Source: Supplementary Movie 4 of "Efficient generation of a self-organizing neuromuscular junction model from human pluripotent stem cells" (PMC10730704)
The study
The authors differentiate human pluripotent stem cells, in adherent culture, into spinal cord neurons and skeletal muscle together in one dish, and test how the two tissues work.

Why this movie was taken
It belongs to the optogenetic tests at about day 75. At day 50 the culture received an AAV carrying channelrhodopsin-2 fused to GFP under the human synapsin promoter, so that neurons can be activated by blue light. The images are brightfield, so GFP is not shown and grey levels report only texture and movement. Per the methods: 20x objective, room temperature, 10 frames per second; three 5-ms flashes of 470 nm light at 10 Hz every 50 s. Curare (10 µM), a blocker of acetylcholine receptors, was added and later washed out. The final frame is labelled as stimulation after curare washing; earlier sections probably show stimulation before and during curare, but this is not confirmed. The framing differs between the first and last frames. Cell line (H1 or XM001), playback speed and scale are not given.

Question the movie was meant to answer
Does the culture move, where and when, is any movement related to the light flashes, and does it differ between the labelled conditions?

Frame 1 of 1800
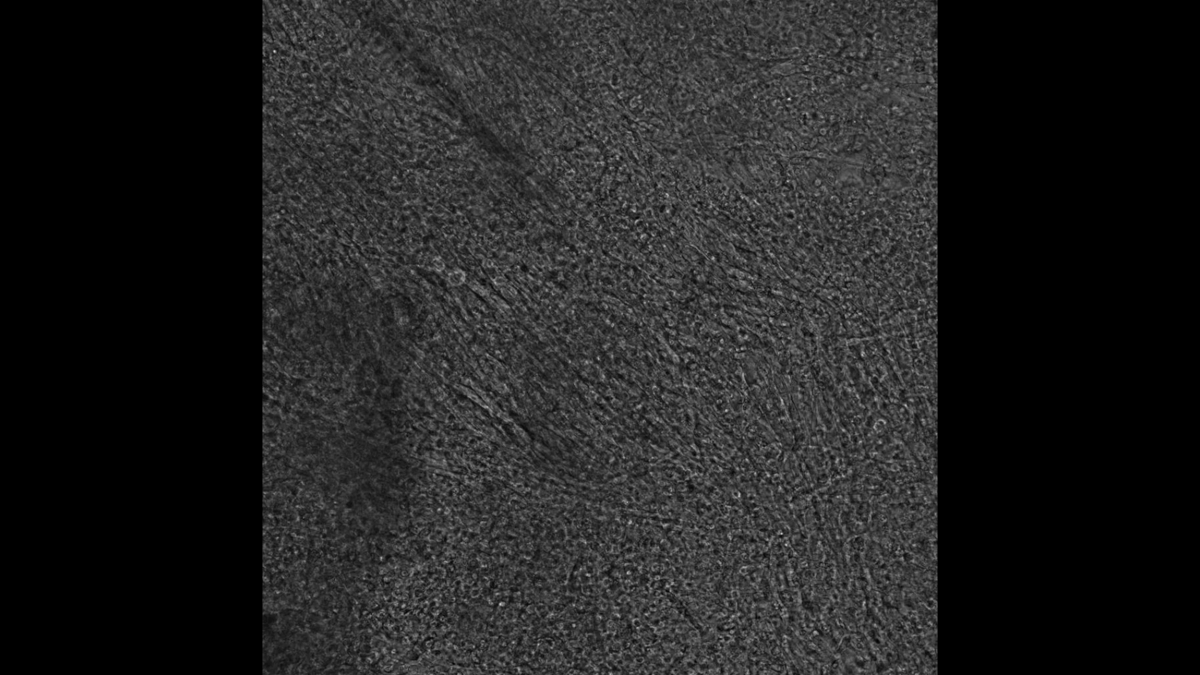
This culture is a human neuromuscular system built in one dish: spinal neurons, including motor neurons, and skeletal muscle fibres that arose from the same pluripotent cells. In a working circuit, a motor axon fires and releases acetylcholine, which opens receptors on the fibre. The fibre depolarises, releases calcium from its internal stores and shortens. Here the synapsin promoter restricts channelrhodopsin-2 to neurons, so blue light should drive the muscle only through neurons. Curare blocks the muscle's acetylcholine receptors while leaving the light-driven firing largely intact, so a twitch that disappears in curare and returns on washing would place the neuromuscular synapse in the path. Spontaneous contraction, or fibres pulling passively on neighbours, must be told apart from it by timing.

The tissue is dense and confluent. Elongated, roughly parallel cells run in bundles through the middle of the field and turn to a steeper course along one side, as expected of aligned myotubes, though brightfield alone cannot identify them. Granular regions of rounded profiles lie between and around them, probably mixed neurons, progenitors and other cells, and the darker patches are probably thicker tissue. Neither synapses nor channelrhodopsin can be seen. A single frame cannot show whether the muscle is at rest, so this serves as the reference shape for later movement.

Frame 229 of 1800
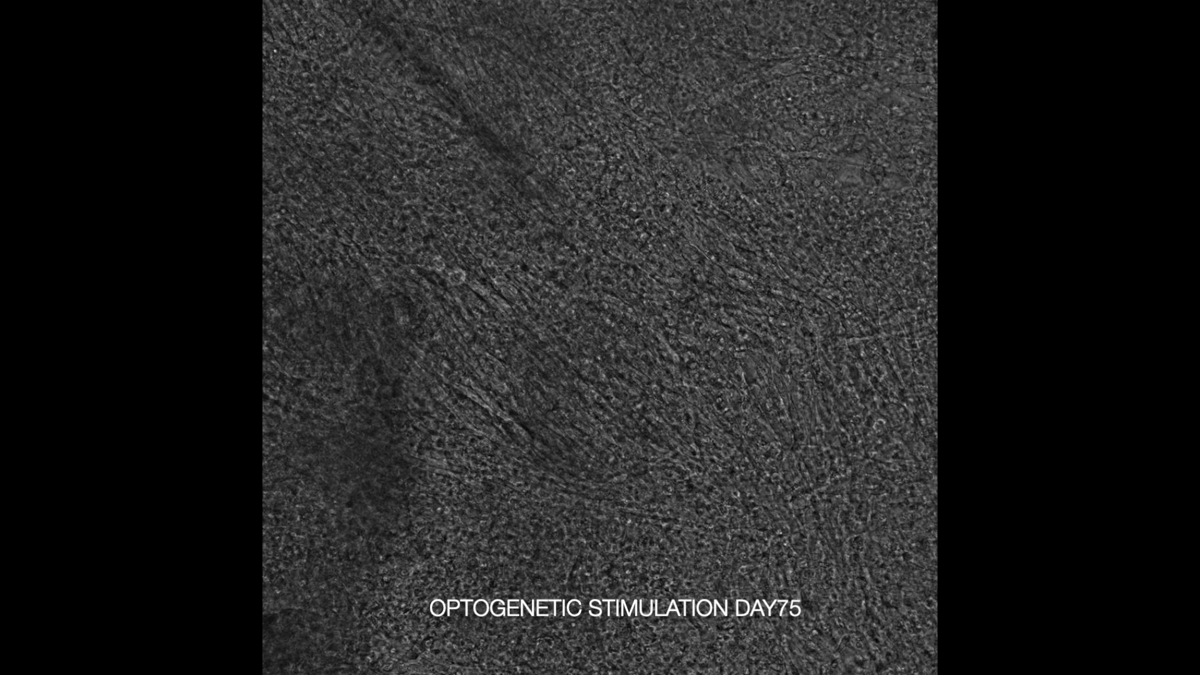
The muscle is twitching rhythmically. Nine brief contractions pass through the whole field by frame 229, the first near frame 28 and then one about every 25 frames. In each, tissue from both sides is drawn toward the granular region between the central and steeper bundles. It reaches its peak within about three frames and slides back over the next five or so, as expected when fibres release calcium quickly and pump it back more slowly. The movement is only a fraction of a cell width, so it is easily missed; frame 229 itself catches the tissue partway through one. Between twitches the fibres return to the same resting shape, with no contracture.

The caption names optogenetic stimulation at day 75 without mentioning curare, so this is probably the drug-free baseline. So constant an interval, with nearly the same pattern of pull each time, favours external pacing by the light trains through the neurons over spontaneous firing, which usually varies. No flash can be seen, so the link to light is inferred from timing. The interval also sets a limit on the clock: if trains come every 50 s, one movie frame spans about 2 s and each twitch would last some 10 s, slow for skeletal muscle. The true time scale therefore stays open.

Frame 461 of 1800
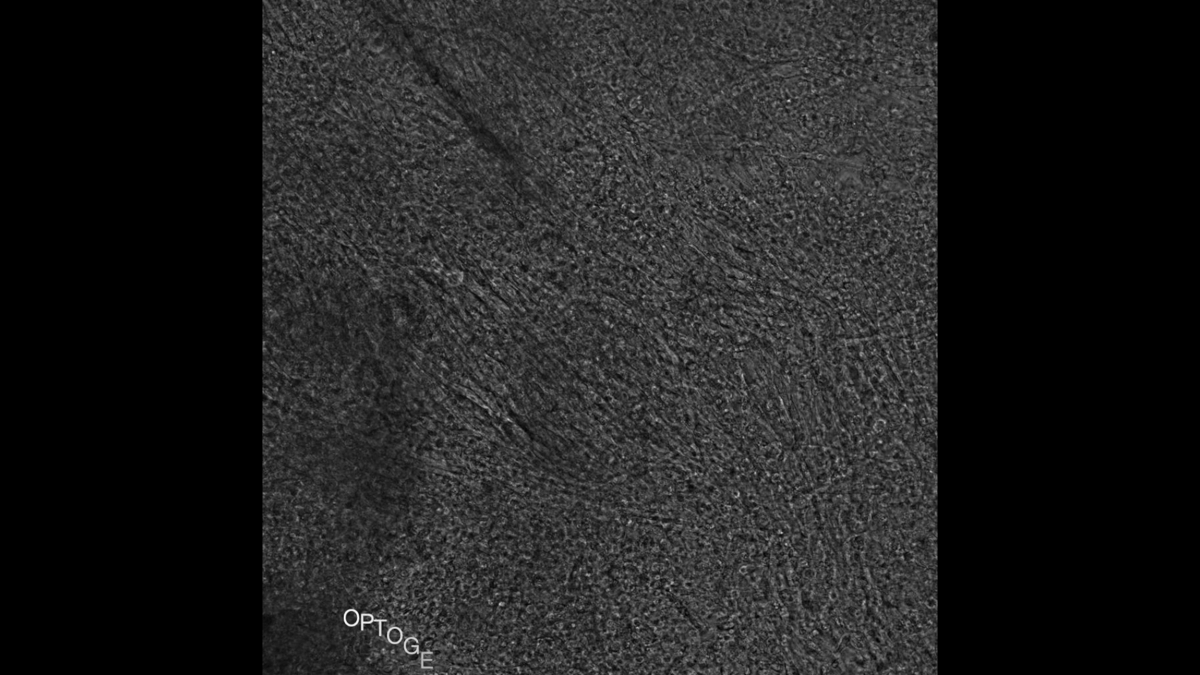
The muscle keeps twitching on the same schedule while the day-75 caption is up: eight more whole-field contractions, the last near frame 427, each again drawing tissue toward the granular region and relaxing fully. None is skipped and the timing does not wander, so the drive reaches the fibres reliably. That is what repeated light trains acting through neurons would give. The fibres show no lasting shortening, and the twitches, though a little smaller than the very first, do not run down toward failure.

The recording ends near frame 450 and another of the same field begins, with its caption still forming at the last moment. The dark furrow across the upper tissue becomes narrower and sharper, and a central bundle is more crisply outlined, while the cells barely change position. Shortening fibres should drag their neighbours along the bundle axis, so refocusing between recordings, perhaps after a solution change, explains this better. The unfinished caption does not yet say whether curare is present.

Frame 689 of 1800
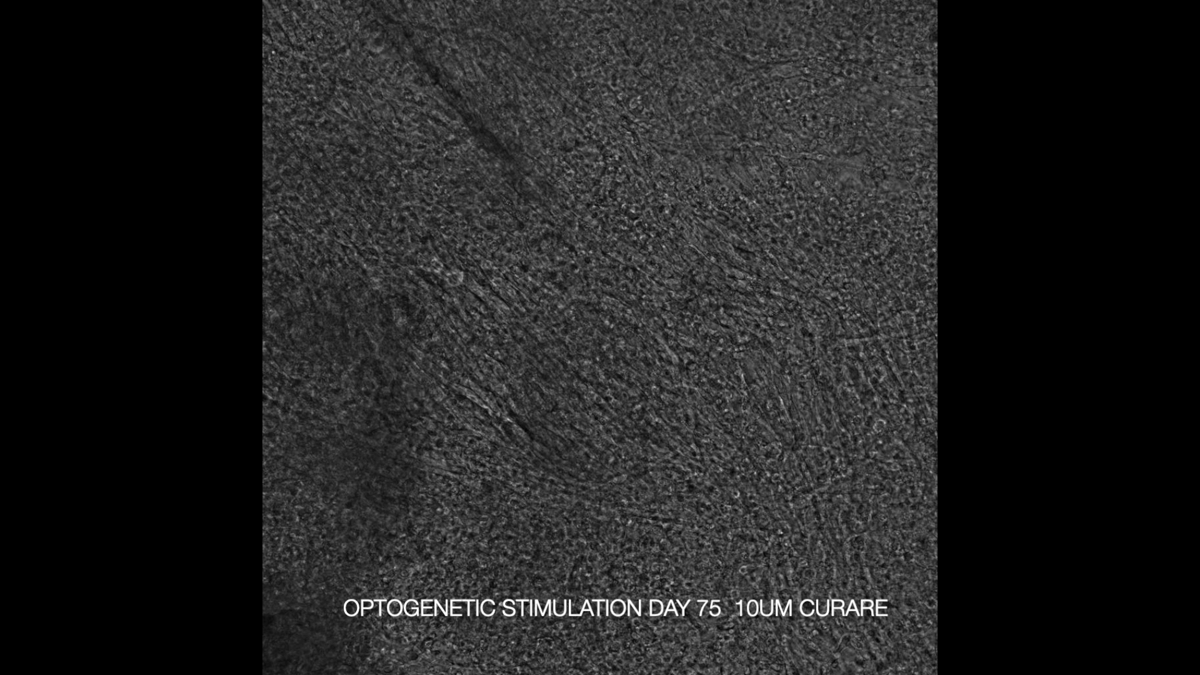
The muscle, now labelled as stimulated in 10 µM curare, has almost lost its twitch. The regular whole-field contraction of the first section falls to roughly a tenth of its strength, and most of the tissue now stays still throughout. Curare competes with acetylcholine for the fibre's receptors without opening them, so this near-silence is what block at the neuromuscular synapse should produce. Reduced light delivery or a change between recordings could lower the response too. The light-driven neurons may still be firing and releasing transmitter, which brightfield cannot show.

The block is not complete. A small group of fibres in the centre of the field still jerks about every 25 frames, the earlier rhythm, and tugs the bundles beside it slightly. The persisting rhythm suggests the pacing goes on and only its passage to most fibres has failed. These fibres may keep enough unblocked receptors to fire, or may be driven by a route that does not need them. The tissue otherwise holds its resting shape, with no contracture, and the sharper furrow and bundle persist, which favours refocusing between recordings.

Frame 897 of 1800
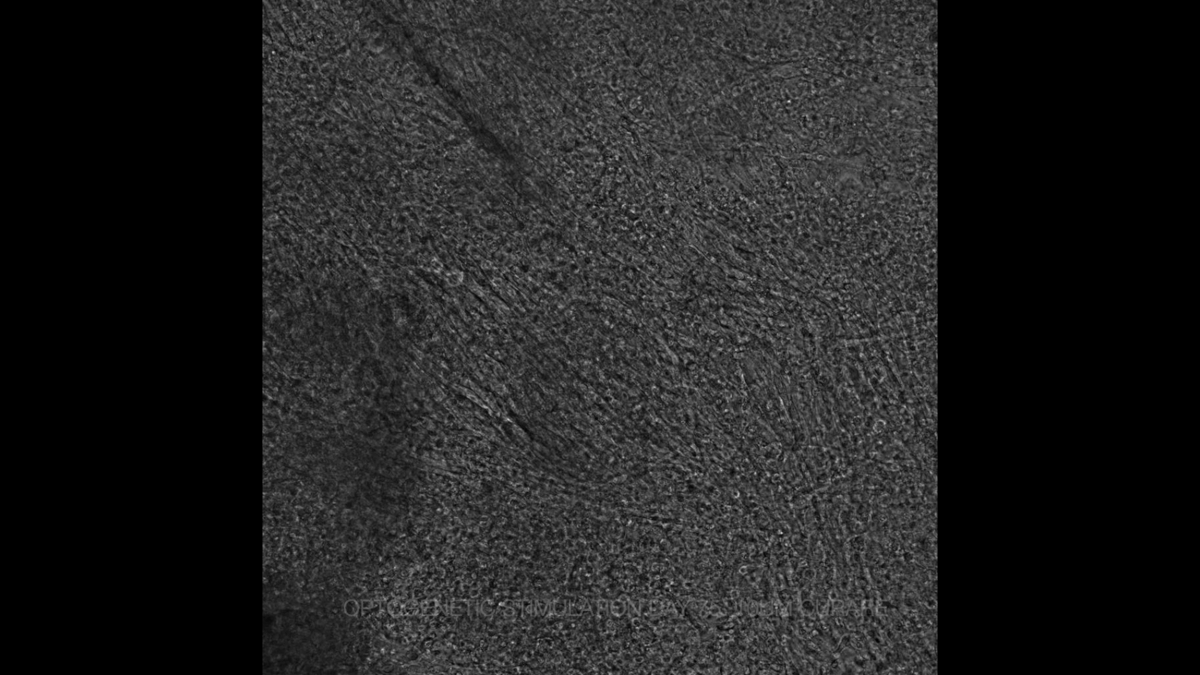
The muscle stays largely silent to the end of the curare section, whose caption is fading at the last moment. No whole-field twitch appears, so the loss of response is sustained, as expected if curare goes on occupying the acetylcholine receptors. The central bundles, the rounded cells alongside and the steeper bundles keep their resting positions, with no contracture and only negligible drift.

The small central group of fibres still jerks every 25 frames or so, with about the same strength as at the start of the section. The block therefore neither deepens nor wears off visibly, and probably reached its steady level before this recording began. Since that group keeps the earlier rhythm, the stimulus is probably still being delivered, which makes lost drive a less likely reason for the quiet around it. Contrast with the drug-free section points to the muscle's receptors as the blocked step, although rundown of the culture would look similar. Washout is the test: curare binds reversibly, so the whole-field twitch should return.

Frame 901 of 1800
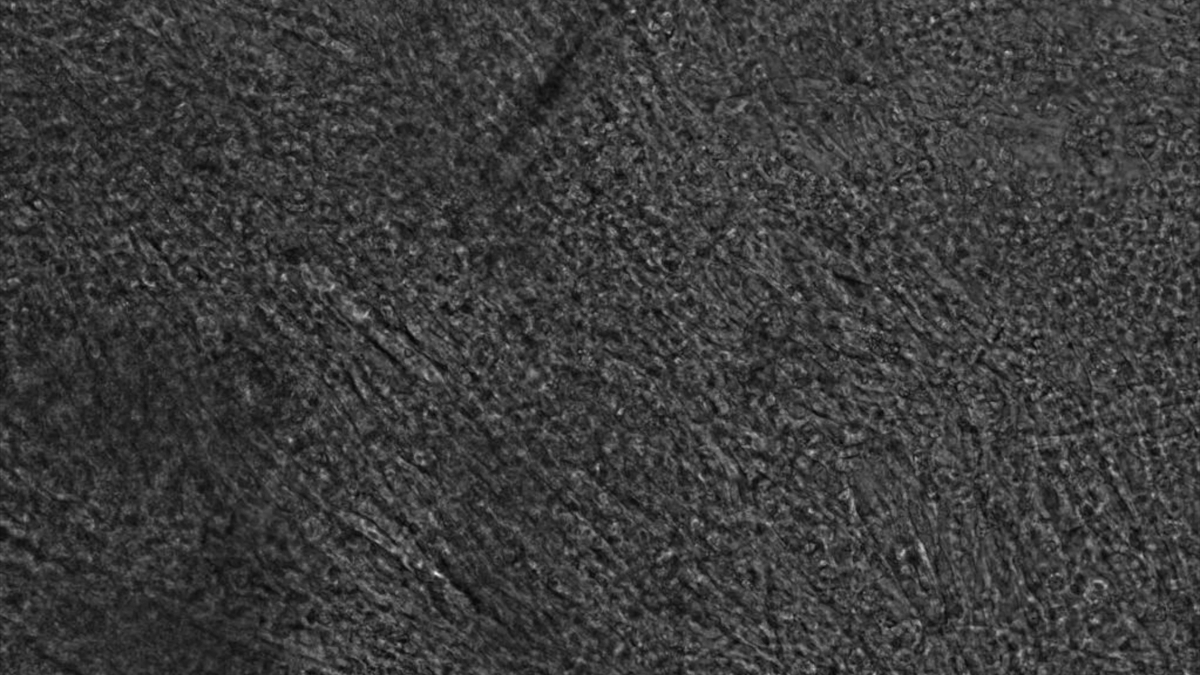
The muscle shows no contraction that can be read from this interval, because the curare recording ends and another begins at larger scale and tighter crop. Allowing for that, this looks like the same tissue: the crisp central bundle, the bright rounded cells above it and the steeper bundles to one side keep their relative arrangement. The apparent displacement is therefore reframing, not fibre shortening. No caption is up yet, but this is probably the washout recording, in which curare should be diffusing off the acetylcholine receptors and leaving them free to open again.

The dark furrow does differ, now slanting the opposite way while the bundles around it keep their course. Muscle pull could not turn it without dragging those neighbours, so, correcting my earlier reading, it is probably a loose strand or flap above the cells, shifted by solution exchange, rather than a crease in the tissue. Recovery of transmission still needs a flash-locked twitch, which these moments do not show.

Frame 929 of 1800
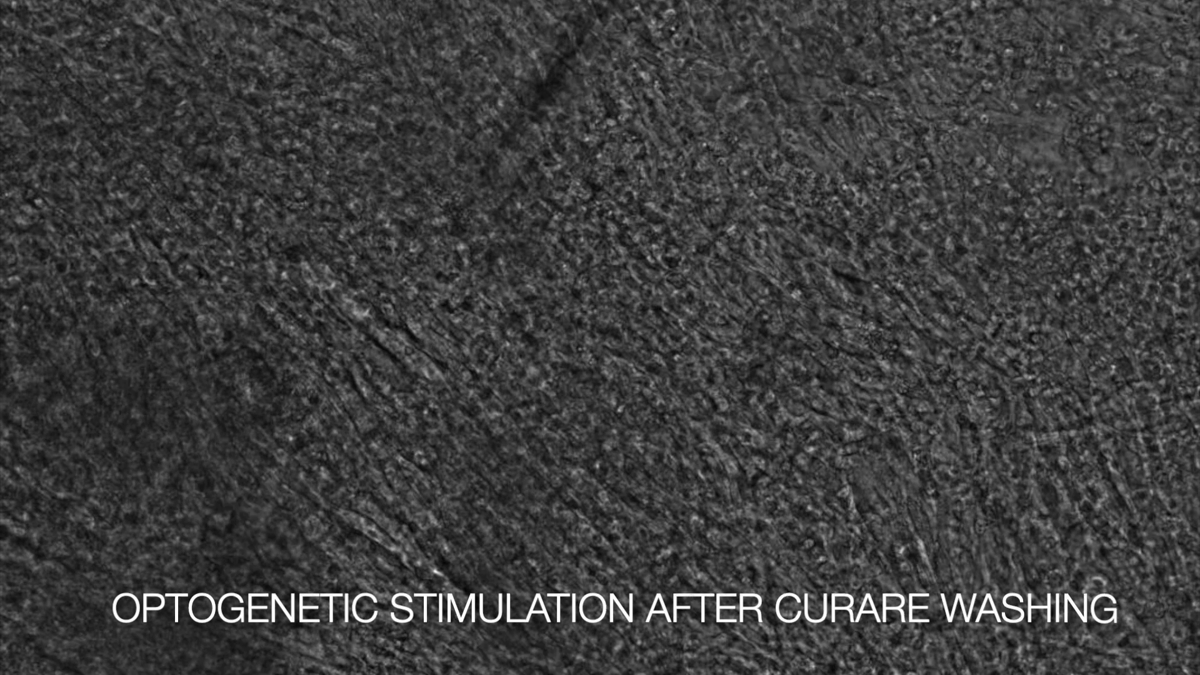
The muscle contracts strongly at the end of this interval, and the caption now confirms that curare has been washed out. Tissue across the field is pulled together near frame 928, about twice as far as a typical twitch of the drug-free section once the larger view is allowed for. The steeper bundles move with it. Up to that point the fibres were at rest. Fast, whole-field contraction is thus possible again, as expected if curare has left the acetylcholine receptors and nerve-released transmitter can open them.

The contraction comes about 27 frames into the recording, much as the first one did in the drug-free recording. A fixed delay from the start of filming suits a programmed light train better than chance firing, though no flash is visible. Its unusual size may reflect rested synapses or fibres after the block. Part of the movement is a near-uniform shift of the field, so some of it could be passive drag. One contraction cannot yet prove recovery, but it is the first whole-field response since before curare. The dark strand keeps its new slant, so whatever turned it happened between recordings.

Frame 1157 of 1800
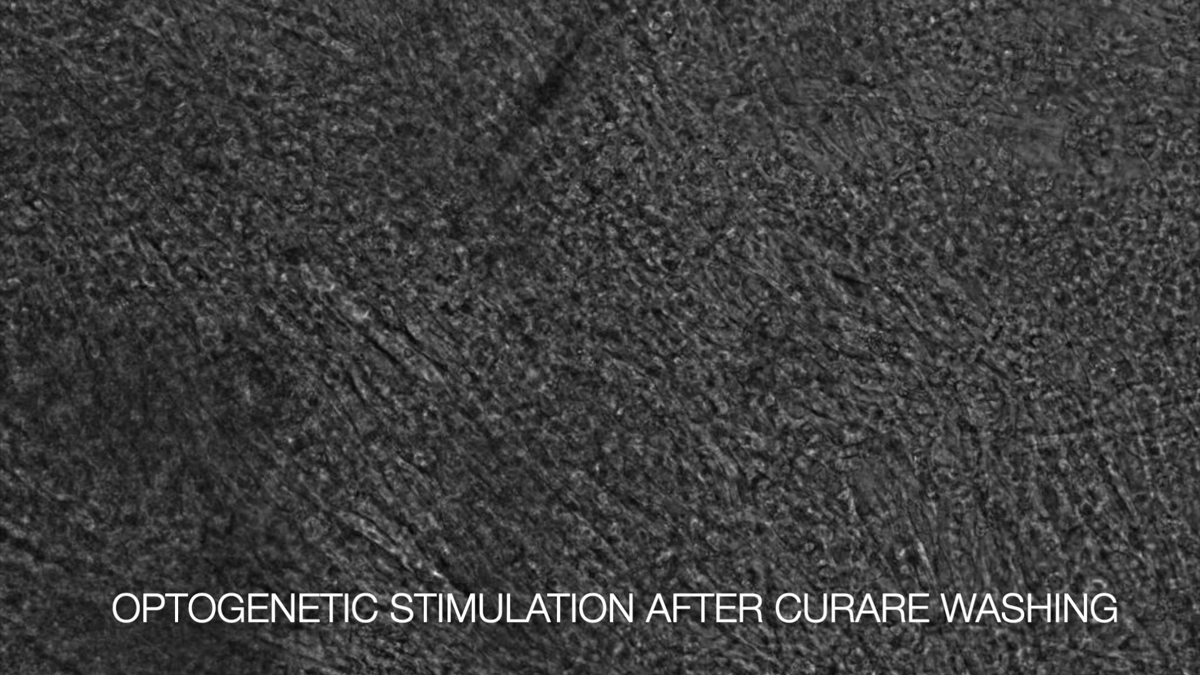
Washed muscle twitches regularly again. Nine whole-field contractions follow one another about every 25 frames, from near frame 952 to near 1153, the same interval as before curare. Each rises within about three frames, relaxes over the next five or so, and leaves the bundles back at resting length. Allowing for the larger view, the tissue moves about as far as it did without drug. The response has therefore recovered almost fully, as expected for a reversible blocker leaving the acetylcholine receptors.

This makes rundown of the culture an unlikely reason for the quiet in curare. It supports a path in which paced neurons drive most fibres through those receptors. The pull again gathers toward the granular region beside the steeper bundles, but the mix of directions differs somewhat, so the fibres may not all have recovered in the same proportions. With no flash visible, pacing by light rests on the regular interval. The wash itself has provoked no contracture.

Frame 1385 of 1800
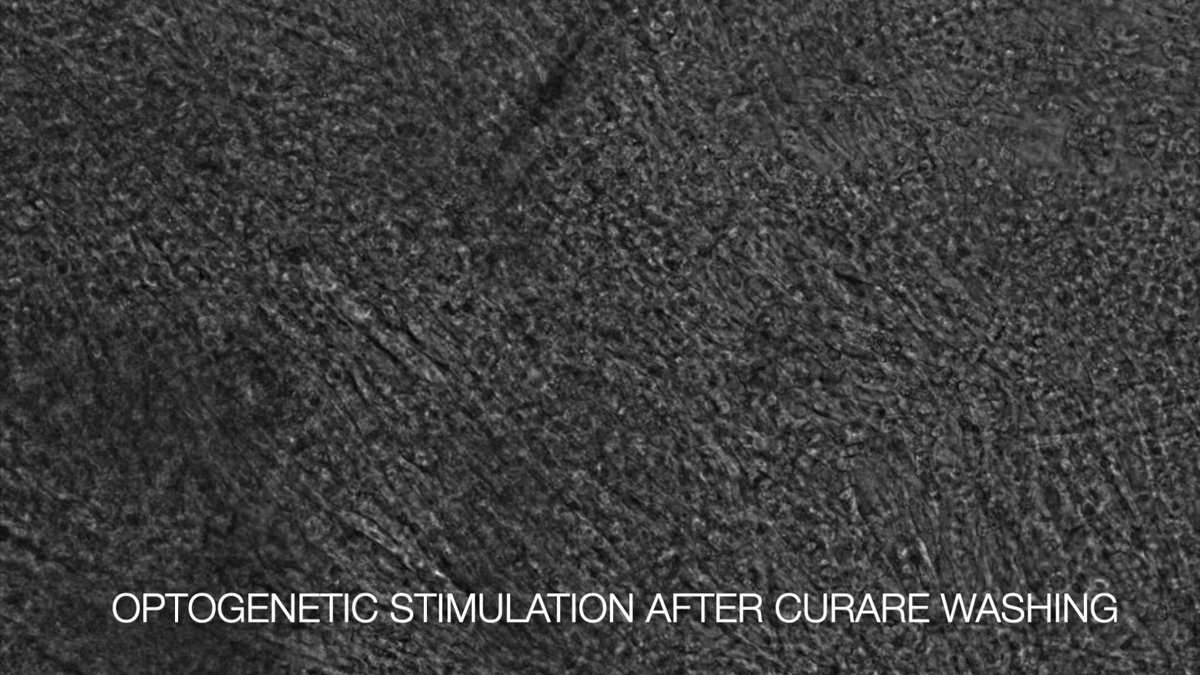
The muscle goes on twitching about every 25 frames, nine more times between frames 1177 and 1378, with no failure and no clear fatigue. Recovered transmission is therefore stable: neurons and synapses can follow this pace repeatedly, probably because the long rests let transmitter stores and fibre calcium recover. The fibres relax after each twitch, and the central bundle keeps its outline.

From about frame 1357 a second movement appears. The whole field shifts sideways, by about as much as a twitch moves it, and largely stays there while the twitches continue on top. Nearly all the tissue moves together with little local shortening, so this is probably a small displacement of the dish or stage, or a passive pull from fibres contracting outside the field, rather than a contracture here. The paced twitch keeps its timing through it, so the neuromuscular response does not depend on whatever causes the shift.

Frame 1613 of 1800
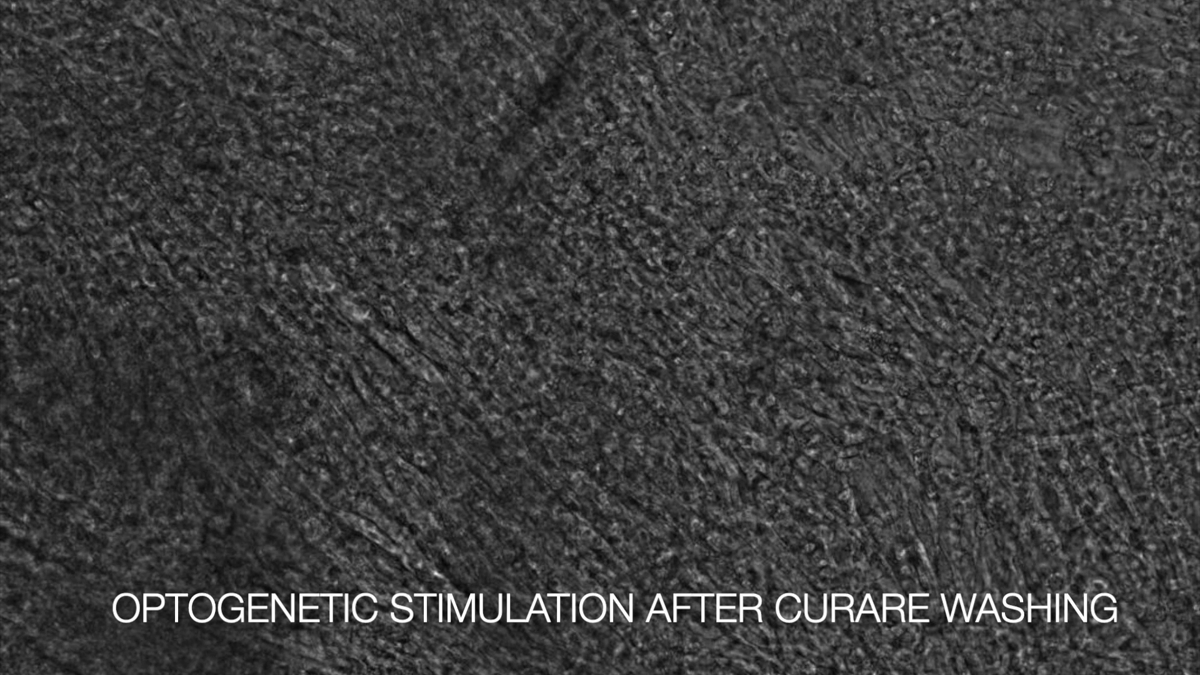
The muscle keeps its rhythm, with nine further whole-field twitches between frames 1402 and 1603, all at the same spacing. The sideways shift that began in the previous interval persists at first and then fades by about frame 1450 to 1500, leaving the tissue back at its earlier rest position. A reversible shift of nearly the whole field could be a slow pull by fibres outside it or movement of the dish; it is not lasting shortening of the bundles here. Twitches recorded during the shift fall on schedule, though the overlap makes their size hard to read.

Brief sideways shifts near frames 1492 and 1570 fall between the regular twitches. They are also mostly uniform, so they may share that source, and an occasional spontaneous contraction nearby is another possibility. They stand out because they are irregular, whereas the main twitch comes like a clock. That contrast strengthens the reading that the main twitch is paced by the light trains and not generated by the muscle alone.

